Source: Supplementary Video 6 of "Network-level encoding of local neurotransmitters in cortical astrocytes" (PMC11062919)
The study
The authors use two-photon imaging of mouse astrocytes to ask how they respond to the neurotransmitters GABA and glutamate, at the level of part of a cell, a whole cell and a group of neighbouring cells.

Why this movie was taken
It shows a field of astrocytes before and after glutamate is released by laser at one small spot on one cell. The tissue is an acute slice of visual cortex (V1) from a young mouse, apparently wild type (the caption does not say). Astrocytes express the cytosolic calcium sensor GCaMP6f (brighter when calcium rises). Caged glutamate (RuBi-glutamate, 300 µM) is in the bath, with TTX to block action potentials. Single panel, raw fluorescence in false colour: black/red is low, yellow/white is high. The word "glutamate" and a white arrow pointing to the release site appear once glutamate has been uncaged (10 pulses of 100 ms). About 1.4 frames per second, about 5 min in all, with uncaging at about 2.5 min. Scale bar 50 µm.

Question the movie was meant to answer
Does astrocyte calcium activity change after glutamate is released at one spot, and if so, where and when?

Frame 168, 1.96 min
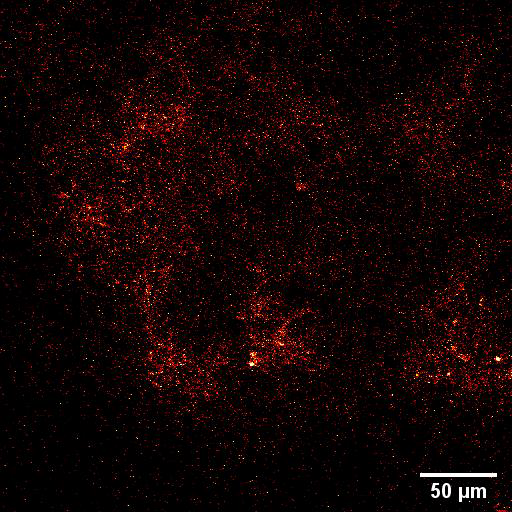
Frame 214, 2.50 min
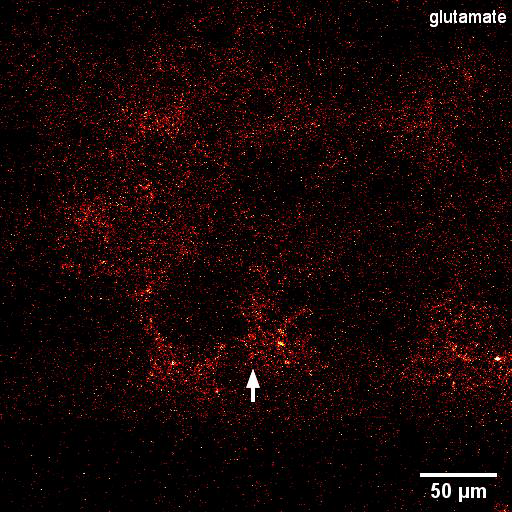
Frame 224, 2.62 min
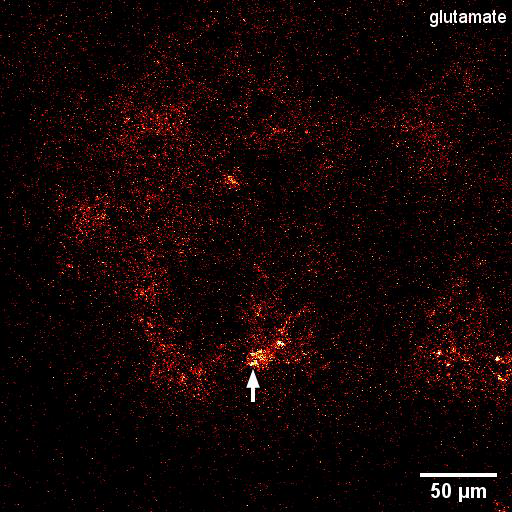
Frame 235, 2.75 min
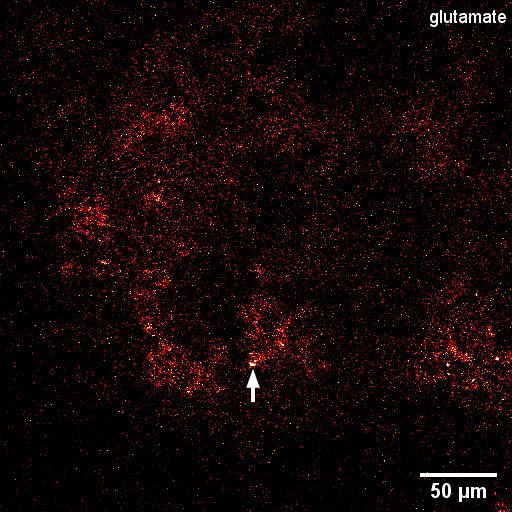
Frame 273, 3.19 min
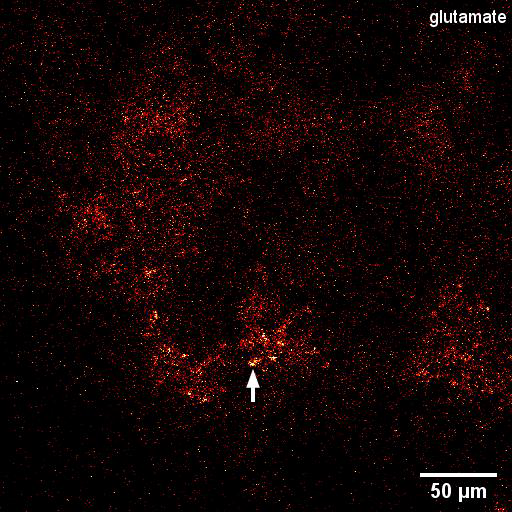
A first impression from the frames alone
A brief spontaneous hotspot becomes a long-lasting calcium domain after glutamate. The spontaneous pair of points near 1.96 min lasted about 7 s. After uncaging, a spot at the same place, to within a few micrometres by eye, stays lit for about a minute. Transporters are known to clear glutamate far sooner, so persistence implies a retained state in the astrocyte: lingering IP3, store-operated entry, or a sensitized IP3-receptor cluster. I infer that glutamate lengthened the active state of an existing microdomain rather than creating a new one. The alternatives are focal laser injury and spontaneous long dwell; other sites in this field can also stay active for tens of seconds.

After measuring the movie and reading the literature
Brief calcium spot stays on after glutamate
One tiny spot on an astrocyte that had lit up by itself for about 6 seconds came on again right after a glutamate puff and stayed lit for about a minute, but most such spots did not do this, and long-lit spots also appeared in untouched neighbouring cells, after GABA, and sometimes before any stimulus.

The decisive controls (laser without caged glutamate, receptor block, repeated trials at this spot) are not among the movies, so the cause of the persistence is untested here. What follows is one site in one cell.

The lower margin of the target astrocyte was mostly quiet before stimulation. At about 116 s two spots 6.6 µm apart lit together; the lower one, beside the later arrow tip, stayed above half-maximum for 6.3 s. Uncaging shows as a faint field-wide glow in frames 214-216. The lower spot rose within about 1.4 s, inside a patch of roughly 140 µm² that then shrank to a point within 1 px of the spontaneous peak. It stayed lit 56-60 s, faded nearly to baseline, and re-ignited at about 260 s. Drift and display changes are excluded. The observation is confirmed.

Video 5 is the same cell with GABA released about 3 µm away: this spot showed only isolated events of 11 s or less. With the paper's averaged laser-alone and antagonist controls, that makes laser injury unlikely, though recording order is unknown. Uncaged glutamate is reported to last 0.5-1 s, so the cell probably holds the signal; how is inference.

The claim that glutamate lengthened an existing microdomain fares less well. Of 77 briefly active sites in the field only 7 later stayed on for 28 s or more, and only 2 of 12 in the target cell. Nine of the 10 long sites were away from the release point. The upper spot of the original pair did not persist, and within the evoked patch earlier activity did not predict persistence (rho 0.03). Videos 3 and 4 formed long domains at the release site, after GABA as well as glutamate, with no clear prior event. Long dwell also occurs before stimulation: 35 s here, 58 s in Video 5.

One measurement does favour reuse of hotspots: 7 of the 10 long sites fell on places active earlier, against 3.0 expected at matched brightness (P = 0.007). But 6 of the 7 were not given glutamate directly, so it shows a field-wide preference for excitable places rather than a local lengthening.

The paper states that Ca2+ near the release site is prolonged, yet finds no significant duration change in stimulated cells; its network figures do not plot single sites. Shared starting points for spontaneous and mGluR-evoked signals are published. What is left is one clean example: a new case of a known kind, of modest interest.

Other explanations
1) Spontaneous long dwell or general network activation as the whole account, about 18%. For: pre-stimulus runs reach 50 frames (35 s) in Video 6 and 82 frames (58 s) in Video 5; 9 of 10 long post-stimulus sites in Video 6 are not the release site, up to 115 frames (81 s), and in Video 5 up to 212 frames. Against: onset locked to the pulses, exactly at the site. It could well explain the second plateau.
2) Focal laser injury, about 9%. For: at the laser spot; no laser-only movie; the paper's laser control is a per-cell average, and its raw 0-30 s event-frequency p is 0.011 (adjusted 0.12). Against: the spot returns close to baseline for about 50 s; Video 5 shows nothing there. But recording order is unknown and the aim differs by about 3 µm.
3) Lingering glutamate, about 5%. Against: GluSnFR events of 0.5-1 s, measured in other slices.
4) Drift, dye or display artefact, about 3%. Against: checks.
5) Chance co-location of the evoked site with the earlier spot: about 35%, overlapping the main reading, which does not need the two to be functionally linked.

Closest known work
PMC11062919 (opened; source, nearest): prolonged Ca2+ near the release site. Same phenomenon; no site-by-site comparison before and after, and no significant duration change in stimulated cells.
PMC7170846 (opened; Arizono 2020): spontaneous local Ca2+ at astrocyte nodes, median 4 s, IP3R- and store-dependent; the mGluR agonist DHPG evokes signals that also start at nodes. Differs: bath agonist; no minute-long hold in the passages read.
PMC5702060 (opened): in HEK293 cells agonist and caged IP3 use the same immobile sites. Differs: cell type, brief puffs.
PMC8533159 (passages): review of Ca2+ influx in astrocyte microdomains; candidate mechanisms only.
PMC12858143 (passages): glutamate on brainstem astrocytes; no site-level persistence seen.
Left as new: one site where a brief spontaneous event and a minute-long evoked event coincide within 0.7 µm.

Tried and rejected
Drift, duplicates, display rescaling, saturation: none explains the plateau. Earlier activity predicting persistence within the evoked zone: no. Long dwell unique to the release site: no, 9 of 10 long sites are elsewhere. Most brief hotspots become long: no, 7 of 77. Long sites falling on earlier hotspots by chance: rejected for Video 6 as a whole (7 of 10 against 3.0 expected, P = 0.007), but not tested for Video 5, where 11 of 25 had any prior run. A preceding hotspot in Videos 3 and 4: none clear. Video 5 as a near-sham for laser injury: quiet at the site, weakened by unknown order and a 3 µm offset.

